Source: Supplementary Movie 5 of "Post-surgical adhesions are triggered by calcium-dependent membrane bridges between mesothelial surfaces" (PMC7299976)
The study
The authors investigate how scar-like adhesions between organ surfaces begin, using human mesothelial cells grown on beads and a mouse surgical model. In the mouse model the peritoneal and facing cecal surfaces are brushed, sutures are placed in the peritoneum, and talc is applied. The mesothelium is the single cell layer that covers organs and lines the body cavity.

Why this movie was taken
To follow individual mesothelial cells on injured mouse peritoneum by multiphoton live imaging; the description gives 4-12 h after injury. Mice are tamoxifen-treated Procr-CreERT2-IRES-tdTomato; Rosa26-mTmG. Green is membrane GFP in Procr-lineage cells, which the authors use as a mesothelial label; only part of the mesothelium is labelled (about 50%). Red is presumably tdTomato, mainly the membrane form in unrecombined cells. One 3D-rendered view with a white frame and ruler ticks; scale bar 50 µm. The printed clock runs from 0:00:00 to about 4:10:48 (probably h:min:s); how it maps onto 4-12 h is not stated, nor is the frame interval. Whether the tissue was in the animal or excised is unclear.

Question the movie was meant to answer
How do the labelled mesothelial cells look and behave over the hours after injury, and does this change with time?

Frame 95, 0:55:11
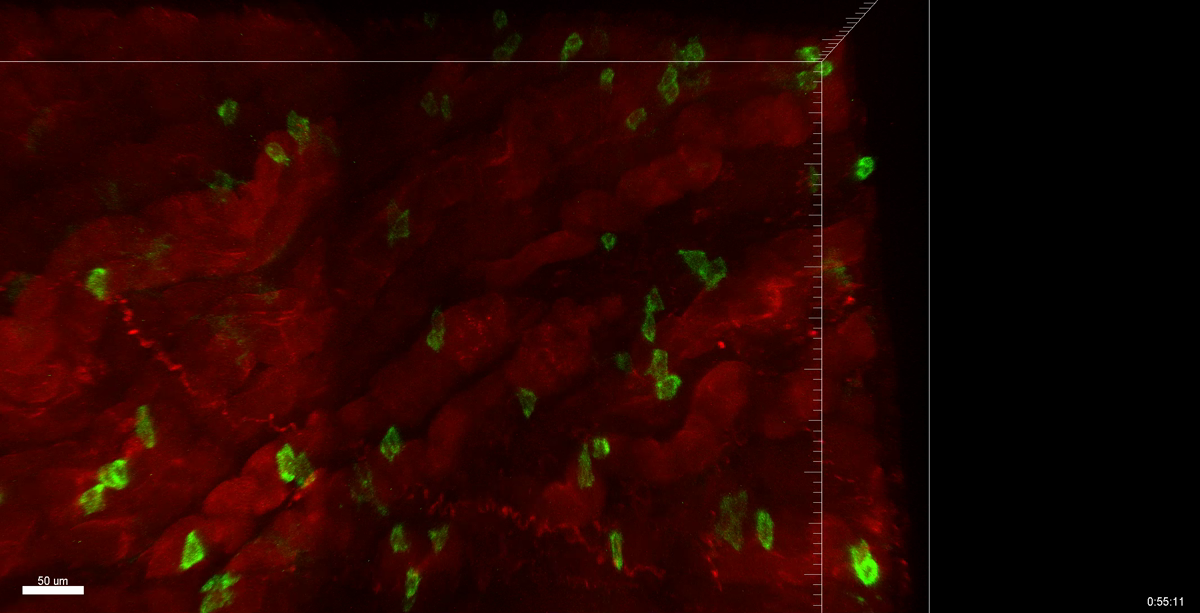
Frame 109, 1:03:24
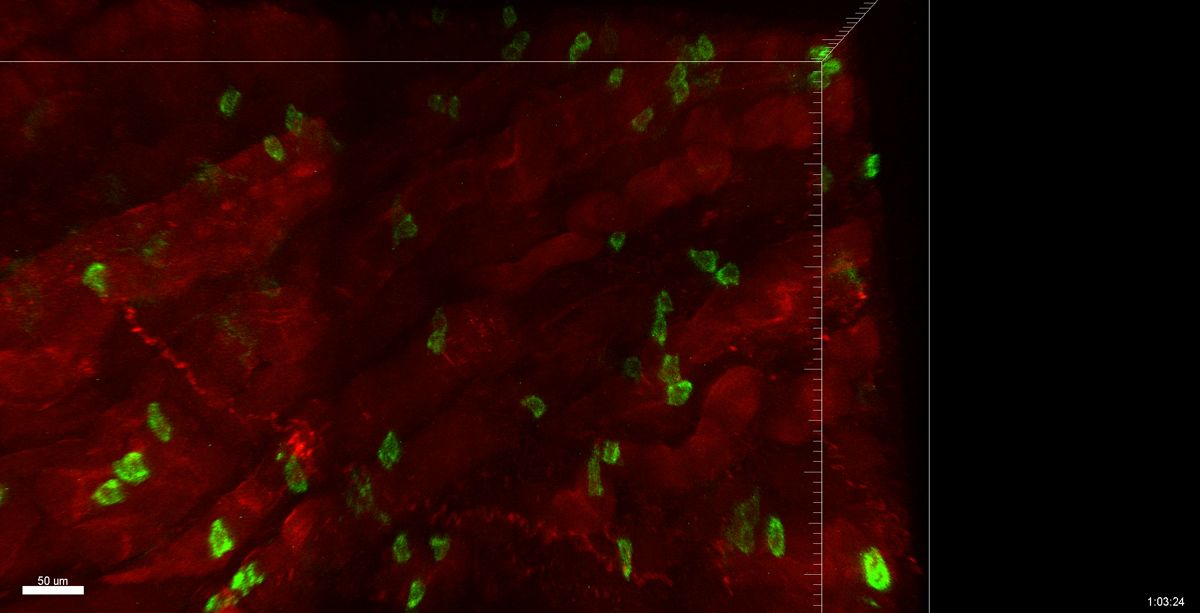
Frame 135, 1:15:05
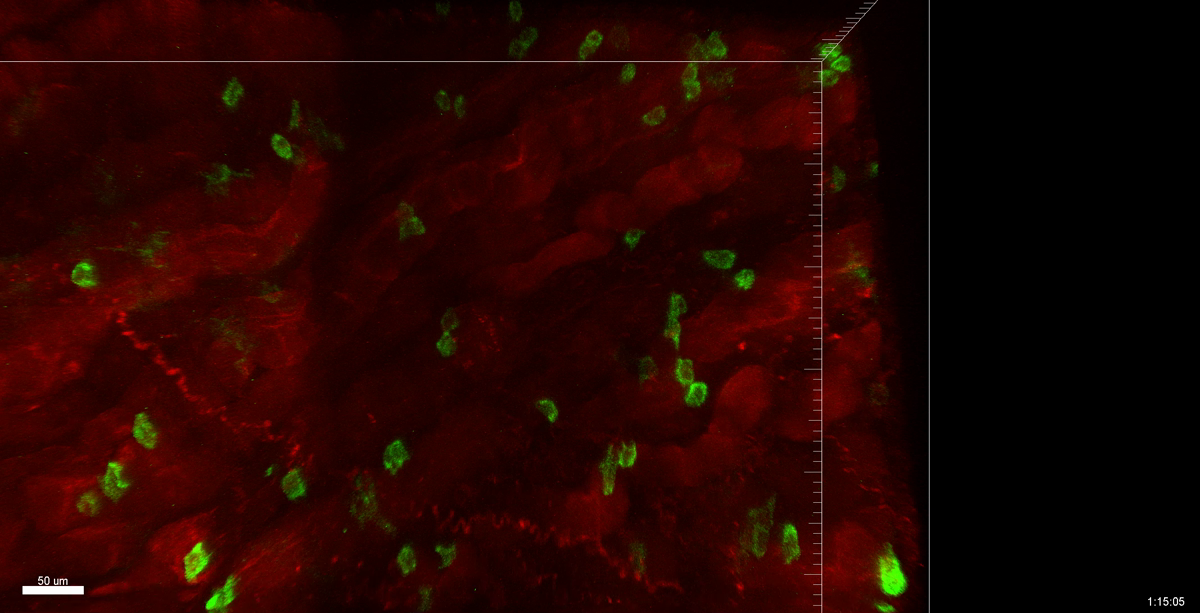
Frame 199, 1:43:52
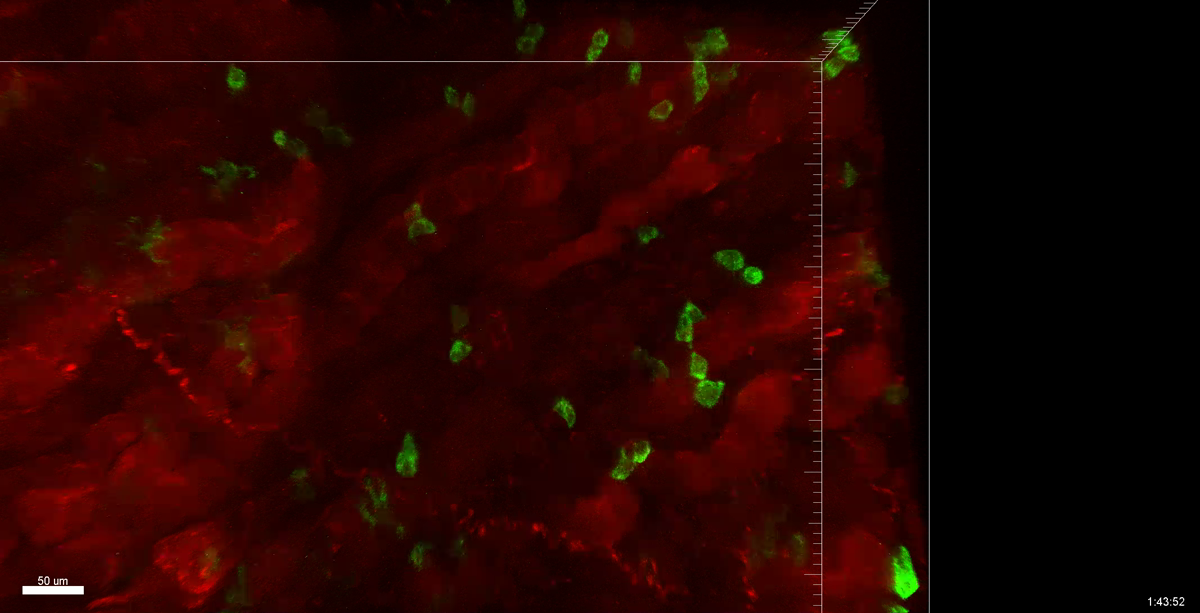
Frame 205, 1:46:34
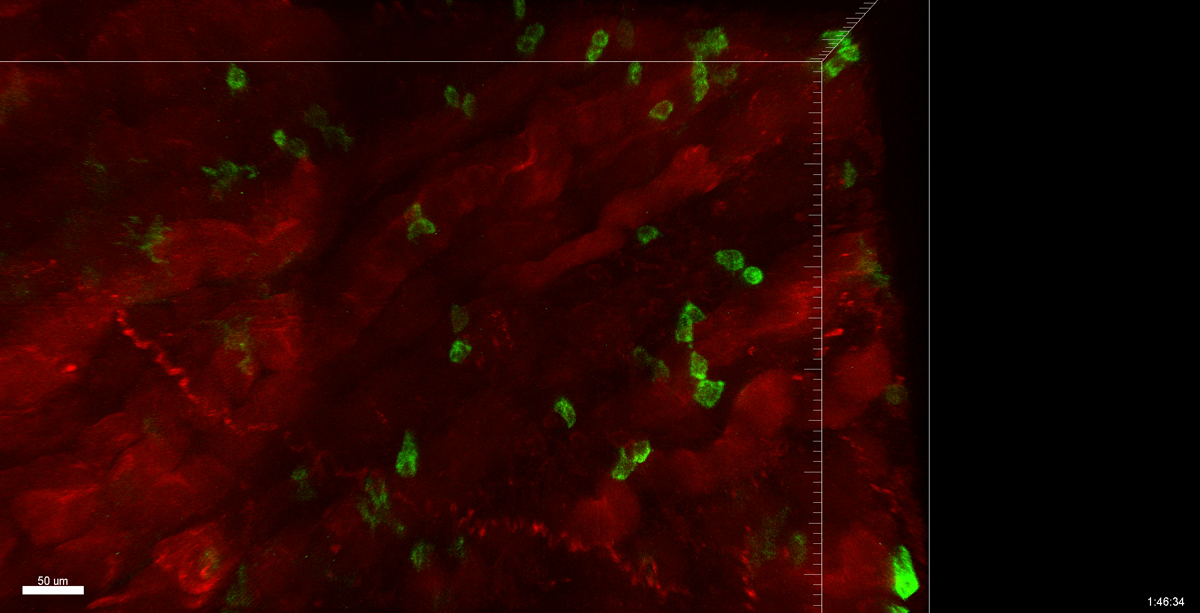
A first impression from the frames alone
A long-lived thin, partly beaded membrane thread joins cells whose bodies have separated. After the chain's middle opens at about 0:50, a tapered tail and then a thin thread, at times with a bead midway (about frame 200), span the gap. A faint thread still seems present at frames 286–300 as the cell bodies round and draw apart, later than the notes placed its loss. Persistence for more than an hour suggests a stable tether rather than a random touch. It could be a retraction fibre held by residual junctions, a nanotube-like link or an active protrusion. If mesothelial cells can hold membrane bridges of this kind sideways, the same behaviour toward a facing surface would be a candidate first step in adhesion; that is inference, because no facing surface is seen here.

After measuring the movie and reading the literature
A thin membrane thread between two separating cells
In injured mouse peritoneum, one faint green thread lies across most of the gap between two rounding cells for about 54 minutes of the movie's clock, but it is first clearly seen only after the gap had opened, and it could not be shown to be unbroken.

When the peritoneum is injured, its covering cells loosen and round up. The first reader saw a thin green thread joining two cells of a chain after their bodies parted, for over an hour, and took it for a stable tether.

Two things that claim needs are not shown. Continuity: in only 2 of 22 volumes does every interior point of the gap rise above the 90th-percentile glow of the neighbouring cells. Origin: just after the gap opens (90-105) nothing beyond glow is resolved, and 109-135 is borderline. Raw z-stacks, actin and junction labels, and tension tests cannot be done on this file.

A strand is nevertheless there, in one gap. Between frames 193 and 301, 20 of 22 chain volumes have most of the gap (at least 78%) above that glow; among other pairs with comparable gaps, 0 of 20 volumes from three pairs do, all late in that window. Ridge levels are 18-65 against flanks of 2-5. The same test flags many other pairs before frame 187 (9 of 22, then 7 of 11), so it says nothing reliable about earlier times. At 249-253 and 280-286 the strand has weak points. The clear phase lasts about 54 min of printed clock, although the paper labels the rounded state 8 h, so real time may be longer.

Before the strand appears, a tail of the upper cell seems to lengthen until it nearly or actually touches the lower cell (gap 10.5 µm at 122, 1.9 at 167, merged at 174); the link is unresolved again at 180-186. Then come a bead, a thread, and after 301 a weak remnant. I favour re-contact by a tail, then drawing-out as the cells round, at about 55%. A hidden tether, active outgrowth or an out-of-plane fragment remain possible.

Three other separating pairs show no comparable thread: 1 of 4. In culture, one process in Movie 3 thins and is lost; Movie 1 labels only nuclei.

The source paper shows this chain linked and then rounded, reports junction loss and protrusions, and shows nanotubes between beads, but not this thread; Supplementary Fig. 5 does not add it. Nanotubes that remain when mesothelial-type cells part, lasting hours, are published in culture, as are nanotubes between peritoneal mesothelial cells. What is left as new is one probable tissue example. Its role in adhesion is untested: no facing surface is seen.

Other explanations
1. A sub-resolution tether held since 0:50 (about 20%). For: the ends stay opposed; slight excess over mean halo at 109-135. Against: within halo at 90-105 and 180-186. Absence at this resolution is not proof of absence.
2. Active filopodium or nanotube growth, perhaps from the lower cell later (about 15%). For: tail lengthening; brighter lower end after 238. Against: it stays on the line between the cells and does not probe. Red/green cannot assign an owner in compressed video.
3. Out-of-plane object, fragment or shed debris (about 10%). For: dim and fragmentary at 275-291 and in 20 of 22 volumes not above halo everywhere. Against: it follows the two cells; red on and off the ridge differ by less than their scatter.
4. Glow of two bright cells: disfavoured for 193-243 and 254-301 (20 of 22 chain volumes against 0 of 20 in other pairs); not rejected for 90-105, 180-186 or 249-253.

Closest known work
Nearest, opened: PMC3302868. Mesothelioma and normal mesothelial (LP9, Met5A) cells form nanotubes; 'type II' nanotubes, which form and remain once two connected cells migrate apart, may last 7 or even 10 h. Same: a strand left between parting cells of this lineage. Differs: culture, mainly tumour cells.
PMC3246504 (opened): nanotubes between primary human peritoneal mesothelial cells, actin-dependent, by filopodia; it says appropriate in vivo data are lacking. Differs: culture.
PMC7299976 (source, opened): same chain; does not describe the thread.
PMC4208614, PMC13237313, PMC11035862: search results only, not opened.
Left as new: one probable example in live injured peritoneum (in the animal or excised is unclear). Searches covered titles and abstracts only.

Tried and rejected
The first gap tracker sometimes joined wrong cells in frames before 135 and at 270 and 318; redone. First run of the tip test failed on an error. A ray scan confirmed one thread direction (110-115 degrees) at 199-259 but failed when cells merged. The all-pairs ridge survey is not usable for gaps under about 10 µm: other pairs score 7.9-22 there from clutter. Colour as a sign of ownership was dropped. Drift by phase correlation was too coarse to separate tail growth from tissue motion.

